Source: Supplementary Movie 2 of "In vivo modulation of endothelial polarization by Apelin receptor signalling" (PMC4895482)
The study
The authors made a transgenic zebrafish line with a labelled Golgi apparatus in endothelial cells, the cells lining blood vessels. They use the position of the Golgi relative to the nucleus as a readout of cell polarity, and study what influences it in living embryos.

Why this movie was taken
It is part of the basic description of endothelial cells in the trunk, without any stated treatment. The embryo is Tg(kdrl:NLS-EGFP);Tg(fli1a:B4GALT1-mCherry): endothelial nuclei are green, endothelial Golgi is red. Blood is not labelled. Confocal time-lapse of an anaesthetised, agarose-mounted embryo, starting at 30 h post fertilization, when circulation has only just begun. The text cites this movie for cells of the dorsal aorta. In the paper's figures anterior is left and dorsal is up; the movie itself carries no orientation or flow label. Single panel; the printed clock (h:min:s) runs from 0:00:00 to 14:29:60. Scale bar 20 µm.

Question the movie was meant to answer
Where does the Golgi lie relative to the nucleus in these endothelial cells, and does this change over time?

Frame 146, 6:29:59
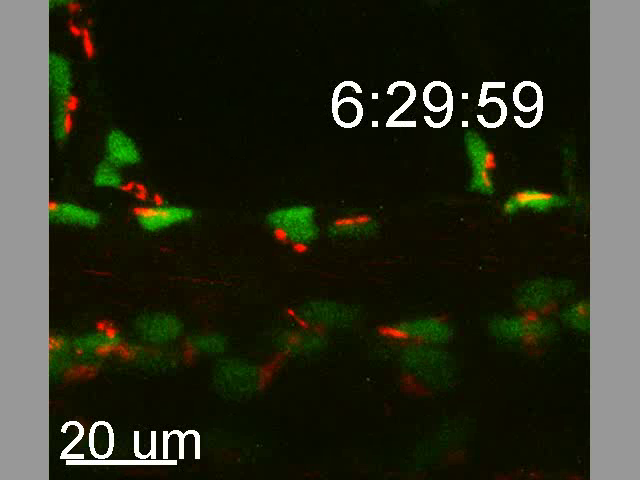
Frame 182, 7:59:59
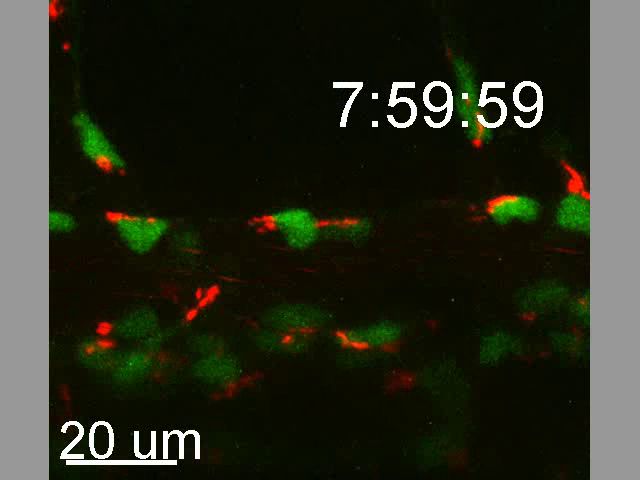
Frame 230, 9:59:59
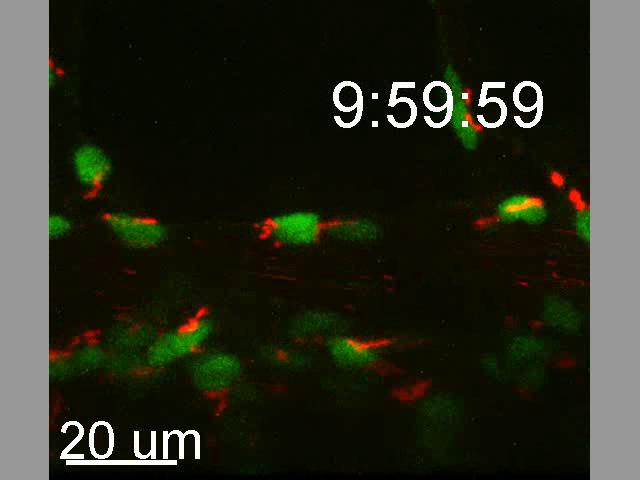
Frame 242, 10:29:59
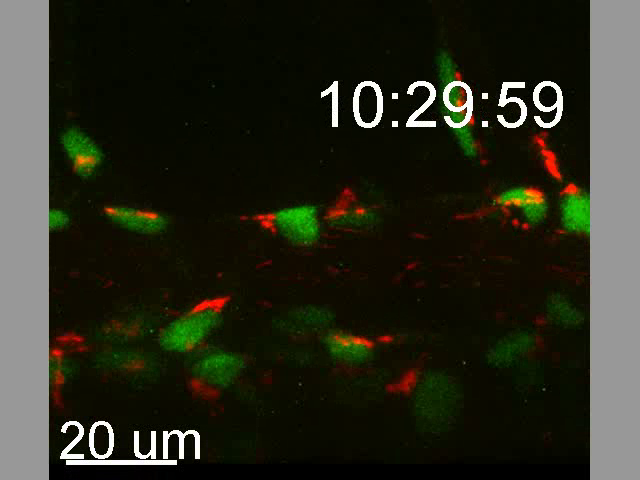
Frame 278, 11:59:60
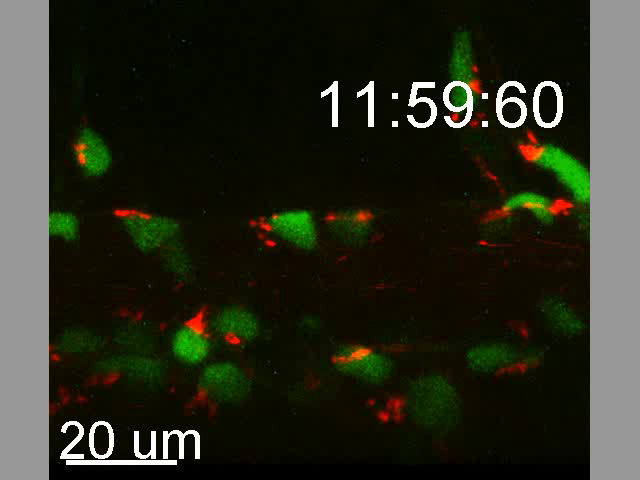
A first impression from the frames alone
One roof cell reverses its Golgi axis by way of the luminal side while the nucleus stays put, then holds it for about 7 h. Frames: the Golgi is posterior at 5:29:59, posterior-ventral at 5:59:59, ventral at 6:29:59, anterior at 6:59:59 and fully anterior by 7:29:59. It then stays anterior to 14:29:60 while neighbours spread or reverse theirs. The nucleus barely moves along the vessel. Inference: this looks like a switch into a latched state, rather than gradual alignment or a by-product of migration. In other arteries, upstream Golgi position under flow is known, but here flow direction is unmarked and adjacent cells do not follow.

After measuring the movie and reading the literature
Aorta cell flips its Golgi to face upstream
In one cell lining the top of a zebrafish embryo's main artery, the Golgi swings from the downstream to the upstream side of a stationary nucleus some hours after strong blood flow starts, which is the very cell and the very event the source paper shows in its Figure 2d.

The tests that would settle cause come first, because they cannot be run here: this movie does not show blood, flow was never stopped in this embryo, and there is one image per 30 min.

The reversal itself is real, in 1 of the 4 roof cells examined. The third cell's Golgi starts over the nucleus, lies 1.7 to 4.0 µm to the right at 1-6 h, passes beneath at 6 to 6.5 h, and lies 3.5 to 5.8 µm to the left at all 16 later points. The nucleus stays within 1.4 µm, so drift or nuclear movement does not make it. A swap between cells is unlikely because the intermediate positions touch the same nucleus.

The event is already published. Fig. 2b is this field and Fig. 2d is this cell at the same clock times, with flow drawn left to right, vigorous flow from 1:30, and the cell labelled polarized at 7:00. The text describes downstream-to-upstream movement and cites this movie. Fig. 2e pools such timings, and Fig. 2k and Supplementary Fig. 3f draw the route.

The first reader's interpretation is partly supported. The crossing takes about an hour after a posterior stay of about five, which is more abrupt than the text's 'gradually'. It is not carried by the nucleus. Neighbours indeed do not make the same reversal: cell 2 was never posterior, cell 4 stays over its nucleus, and the far-right cell moves from left to right and ends posterior. A roof cell in Movie 1 also stays posterior. These count against a uniform response to flow, and fit the paper's figure of 72.9% polarized at 48 hpf. Flow direction, however, is not unknown: Fig. 2d marks it.

The 'latched' part is untested. In Movie 4, with BDM, the upstream offset is lost in 3 of 3 cells within about 2.3 to 4.3 h, though red dims and the roof cell's late values rebound. The paper reports 86.4% depolarized after 12 h (Fig. 3t). Cultured cells, by contrast, keep polarity without shear, so a latch of some hours cannot be ruled out.

What is left is small: in one cell the Golgi goes round a still nucleus, where PMC3798183 proposes that drag moves the nucleus. No second secure case was found in 3 other movies. I judge this finding reported by its source.

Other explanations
1) Latch that no longer needs flow: the hold of at least 7.5 h is seen, but flow went on as far as known, so it is untested here. Against: with BDM, floor cell 1 went from -3.7 to -5.1 µm (0-3 h) to -0.5 to -1.7 (4.3-6.7 h), the roof cell from -3.0 to -5.6 (0-2 h) to -0.3 to -1.2 (2.3-4 h), and floor cell 2 from about -4 to -0.3 to -2.1 (2.7-4.3 h). Caveats: red dims strongly, and the roof cell reads -3.5 to -4.2 again at 4.3-5.0 h. That is 96 hpf under a drug, so a latch of some hours is not excluded. About 3%. 2) Golgi of another cell: about 2%; the 6.0 and 6.5 h positions touch this nucleus and no second bright nucleus arrives, and Fig. 2d renders it the same way; no 3D data here. 3) Drift, splicing, or nuclear movement: excluded by checks. 4) Random wandering: 16 of 16 later points are anterior, but the points are not independent and the far-right cell does wander, so it is not fully excluded; counted within the remaining few per cent. 5) By-product of migration: unlikely for this nucleus; whether the cell body moved is unseen, since membranes are unlabelled.

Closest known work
PMC4895482 (source, opened): the same cell, frames and direction. PMC3798183 (opened at matching passages): confluent cultured endothelium polarizes against flow and stays polarized for long intervals without shear; it attributes this to the nucleus being pushed downstream, while here the nucleus stays within 1.4 µm. Left as new: only that stillness and the hold after 7:30, in 1 cell. PMC4798962 and PMC7960671 (abstracts only): polarity against flow set by Wnt, flow level and VEGF; no single-cell route in the abstracts.

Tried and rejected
My first reading that neighbouring roof cells follow the same reversal was wrong and is withdrawn: crops of every time point show cell 2 was never posterior and the far-right cell ends posterior. Automatic tracking of the fourth and far-right cells is unreliable (merged or lost masks, overlapping Golgi). Including all nearby red contaminates the third cell with the fourth's Golgi, so both versions are given. No finer sampling exists. My first estimate that upstream Golgi is lost by about 3 h in Movie 4 was replaced by measurement: about 2.3 to 4.3 h, with late points noisy and floor cell 2 mistracked after about 6 h. Movies 1 and 3 were judged by eye only.

